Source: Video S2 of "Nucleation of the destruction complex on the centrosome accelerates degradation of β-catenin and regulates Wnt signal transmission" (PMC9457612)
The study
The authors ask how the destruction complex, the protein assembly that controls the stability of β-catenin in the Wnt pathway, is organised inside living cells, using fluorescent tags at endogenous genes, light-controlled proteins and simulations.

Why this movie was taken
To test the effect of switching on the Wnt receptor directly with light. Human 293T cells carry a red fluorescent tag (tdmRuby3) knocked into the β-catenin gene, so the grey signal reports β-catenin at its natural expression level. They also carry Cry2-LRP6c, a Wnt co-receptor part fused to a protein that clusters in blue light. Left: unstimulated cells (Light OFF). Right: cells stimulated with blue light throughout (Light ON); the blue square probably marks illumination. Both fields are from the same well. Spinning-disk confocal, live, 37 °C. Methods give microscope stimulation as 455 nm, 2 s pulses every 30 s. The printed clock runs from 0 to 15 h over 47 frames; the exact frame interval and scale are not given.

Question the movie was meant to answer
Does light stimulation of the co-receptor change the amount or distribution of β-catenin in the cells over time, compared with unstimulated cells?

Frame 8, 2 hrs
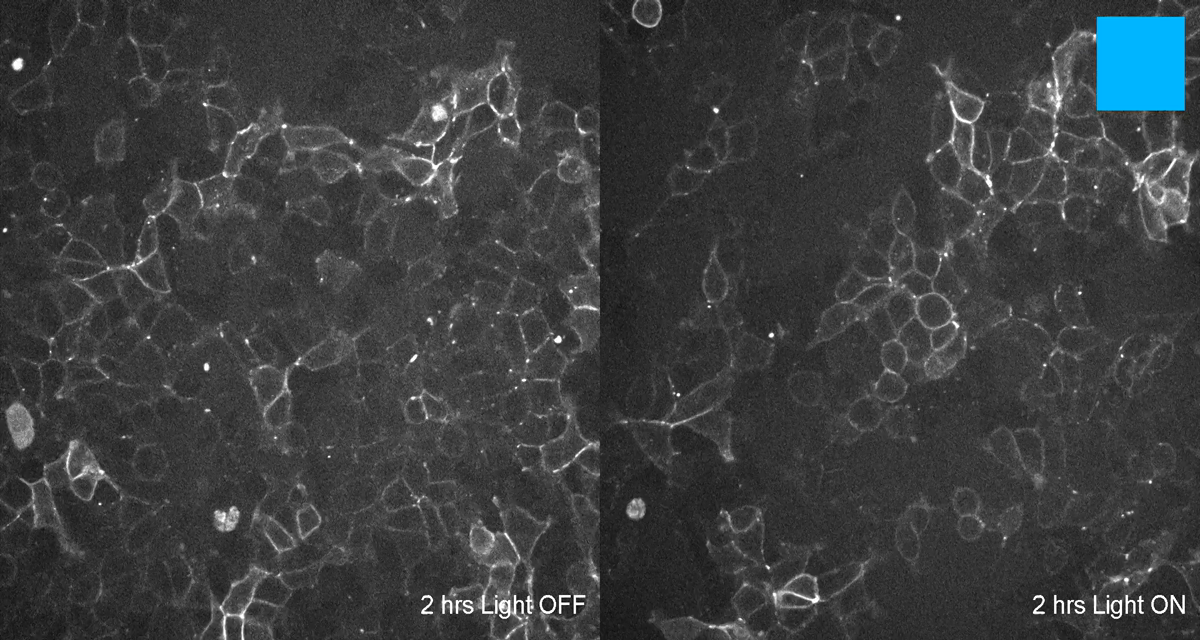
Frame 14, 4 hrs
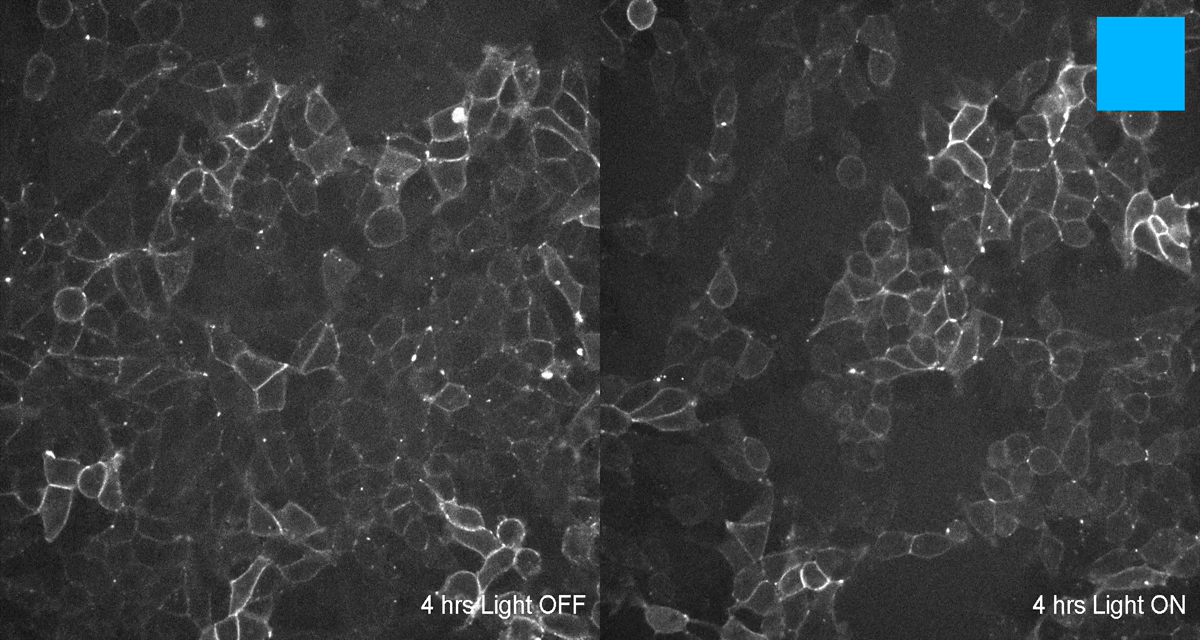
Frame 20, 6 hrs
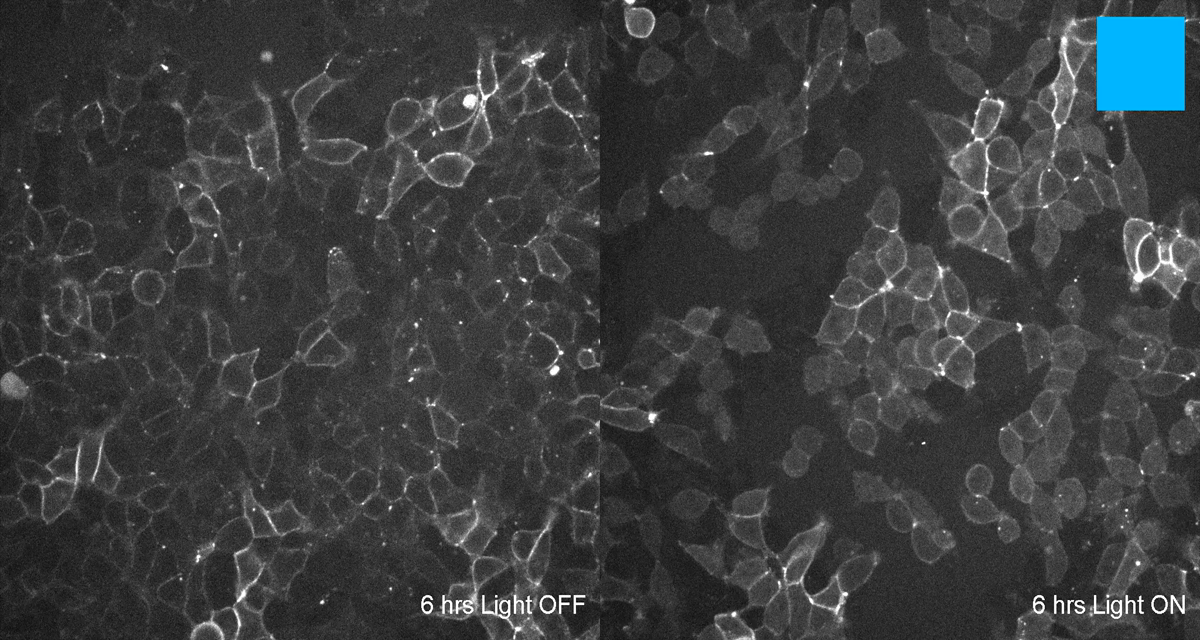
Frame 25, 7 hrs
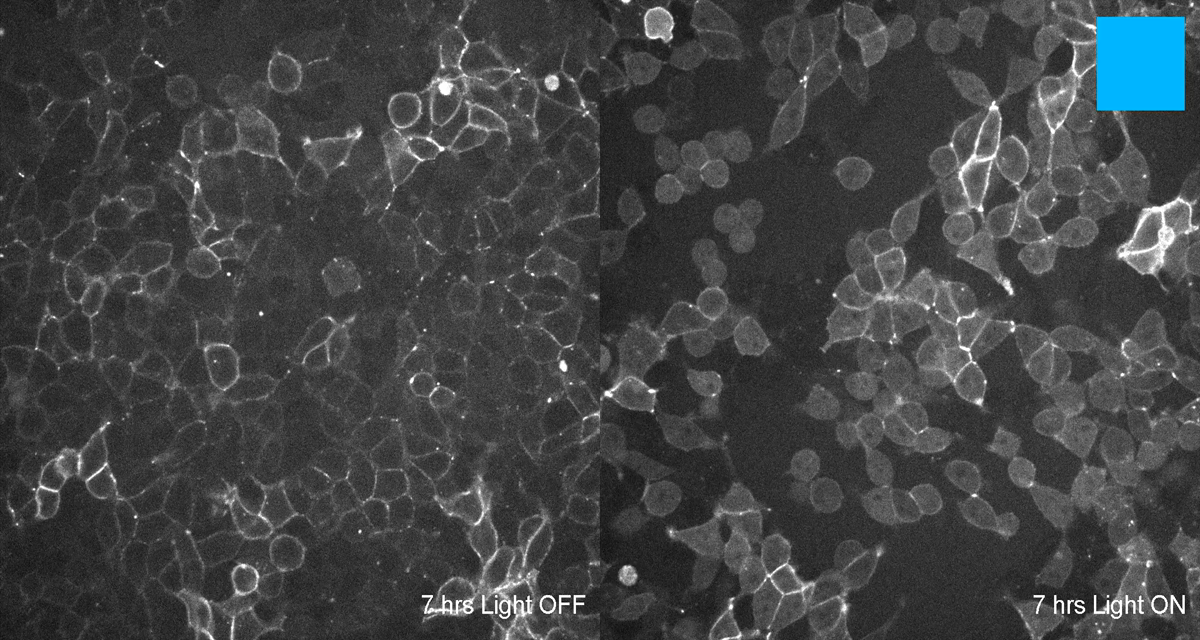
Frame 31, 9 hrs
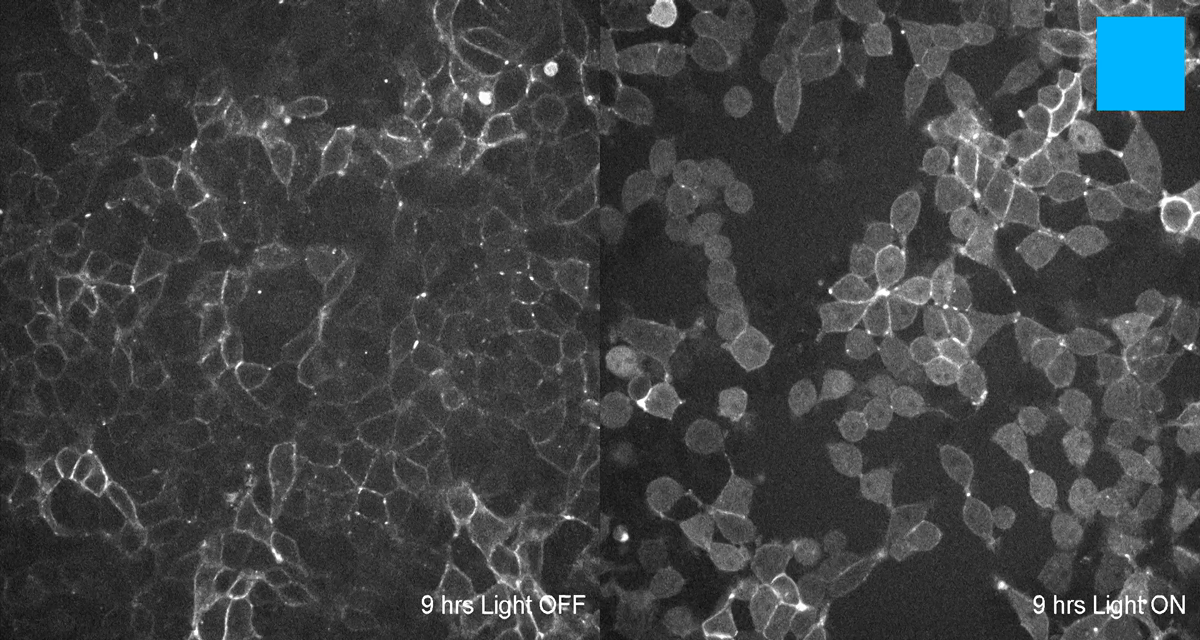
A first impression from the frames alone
Lit cells retract and round up as the β-catenin response begins, while the unlit field becomes a confluent sheet. Seen: sharp-edged dark gaps open in the lit field from about 2-4 h. By 5-9 h the surrounding cells are compact ovals or spheres joined in chains, and they stay that way. Unlit cells spread and pack into a continuous sheet over the same time. Gap opening seems to start slightly before the clear rise in cell-body signal. Inference: co-receptor clustering may change adhesion or actomyosin tension independently of β-catenin transcription, or repeated blue light may be stressing the cells. Thicker cells would also inflate the apparent diffuse rise, so this is both a possible phenotype and a confound. One field per condition limits the claim.

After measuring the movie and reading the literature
Lit Wnt cells leave gaps; cause untested
In the one lit field, human kidney cells with a light-activated Wnt receptor part ended with bare spaces between compact cells while the one unlit field filled in, but the lit field started sparser, its bare area did not grow on balance until after about 9 hours, and the cause was not tested.

Three tests that would settle the cause could not be run on these files: lit cells without the light-activated receptor at matched density, a volume dye with z-stacks, and replicate fields. What follows rests on one lit and one unlit field.

By the end these look very different. Unlit cells form a thin-walled sheet; lit cells are compact and separated by sharp dark spaces. The first reader thought light made them retract from 2-4 h.

On balance it did not, at that time. The lit field began sparser: structure-free area was 0.34 at frame 2, against 0.23 unlit. Unlit, it fell to about 0.07-0.09. Lit, it fell to 0.22 by frame 29 and rose to 0.32 only by frame 44. Two thirds of the area empty at frames 8-11, and half of that at frames 29-32, was empty from the start. One place clearly emptied early, but more area filled than emptied. What changes at 4-8 h is largely visibility: early cell bodies are as dim as the medium, and accumulating β-catenin lights them up. Gap opening therefore cannot be shown to precede the β-catenin rise. Rounding is visible, but few masks were near-circular (9 of 46 at frame 40, 2 of 40 at frame 47), and shrinkage per cell was not shown.

What remains is a failure to close gaps and a loss of covered area at 9-15 h. The cause is open. Pointing to the Wnt/GSK3 branch: the GSK3 inhibitor CHIR gives compact cells with gaps in Video S1 and in a dark panel of Fig. S4A, though by eye, and my measurement of Video S1 failed its control. Pointing the other way: Wnt-3a panels at 16 h show a sheet, perhaps because that response is weaker. On light stress, lit Opto-GSK3 cells in Fig. 4D stay outlined, while the lit DMSO panel of Fig. S4A has fewer outlines and two round cells. Light stress is less likely, not excluded.

The source paper pictures the rounded lit cells in Fig. 1G but uses them to score puncta; passages found do not discuss shape. The nearest paper opened reports that Cry2-LRP6 activation in human stem cells changes adhesion proteins, scatters and piles cells (PMC10399980). A possible spreading failure in 293T cells is what is left as new.

The useful part is a caution: thicker cells may inflate single-plane intensity, although a roughly ten-fold plotted rise (Fig. 1L) is unlikely to be thickness alone (inference).

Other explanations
1. Density plus unmasking only, no shape change (about 27%). For: sparser start, 50-67% of later gaps already empty, no per-cell shrinkage shown, few circular masks. Against: late net gap growth, one clear local emptying, round cells visible in the zoom.
2. Blue-light stress (about 13%). For: blue light can alter cultured cells (PMC8718804); compaction comes after many hours of light; the Fig. S4A DMSO + Light ON panel has fewer, dimmer outlines and two rounded cells, so a light effect is not excluded. Against: that panel lacks the bright compact bodies; lit Opto-GSK3 cells (a Cry2 fusion) with Wnt-3a at 16 h remain outlined, not rounded (Fig. 4D); settings were chosen to limit phototoxicity. Single panels, and dim cells hide gaps.
3. Receptor clustering acting on adhesion or tension independently of β-catenin (about 5%). For: nothing separates it; weak Wnt-3a panels lack gaps. Against: similar look with CHIR, which needs no clustered receptor; no clear onset before the β-catenin rise.
4. Focus shift (a few %). Sharp edges persist and OFF is stable; not excluded without z.

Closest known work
Nearest opened: PMC10399980 (passages): Cry2-LRP6 (optoWnt) human ES cells under light switch E- to N-cadherin, scatter and pile up to ~60 µm; lit wild-type cells change gene expression minimally. Same: receptor switch alters adhesion and shape. Differs: stem cells, 48 h, mesenchymal. Left as new: only a possible spreading failure in 293T over 9-15 h, in one field.
PMC9144176 (passages): review saying Wnt activation depletes integrin beta-1 from the membrane; cites Tejeda-Muñoz 2022 iScience, not opened. Differs: no opto-LRP6 time course in what I read.
PMC8718804 (passages): intensity-dependent blue-light effects on PC3 motility. Differs: cells and readout.
PMC9457612 (source, opened): pictures the shape, does not discuss it.

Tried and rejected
Brightness thresholds before about f16: rejected, bodies match the medium and the f17 threshold broke. Three ridge thresholds: same divergence, different absolute values; they find visible late gaps, but can call dim cells empty, which may overstate early empty area. Per-cell area: rejected as method-biased. Video S1 threshold area: 0.22-0.28 in DMSO and 0.16-0.33 in CHIR, failed its negative control, so the CHIR comparison is visual only. Literature: 9 searches (35 are the outputs that were used), no 293T rounding by opto-LRP6 found, which is weak evidence of absence. Correction on checking: I earlier called the lit DMSO panel of Fig. S4A unrounded; it contains two rounded outlined cells.

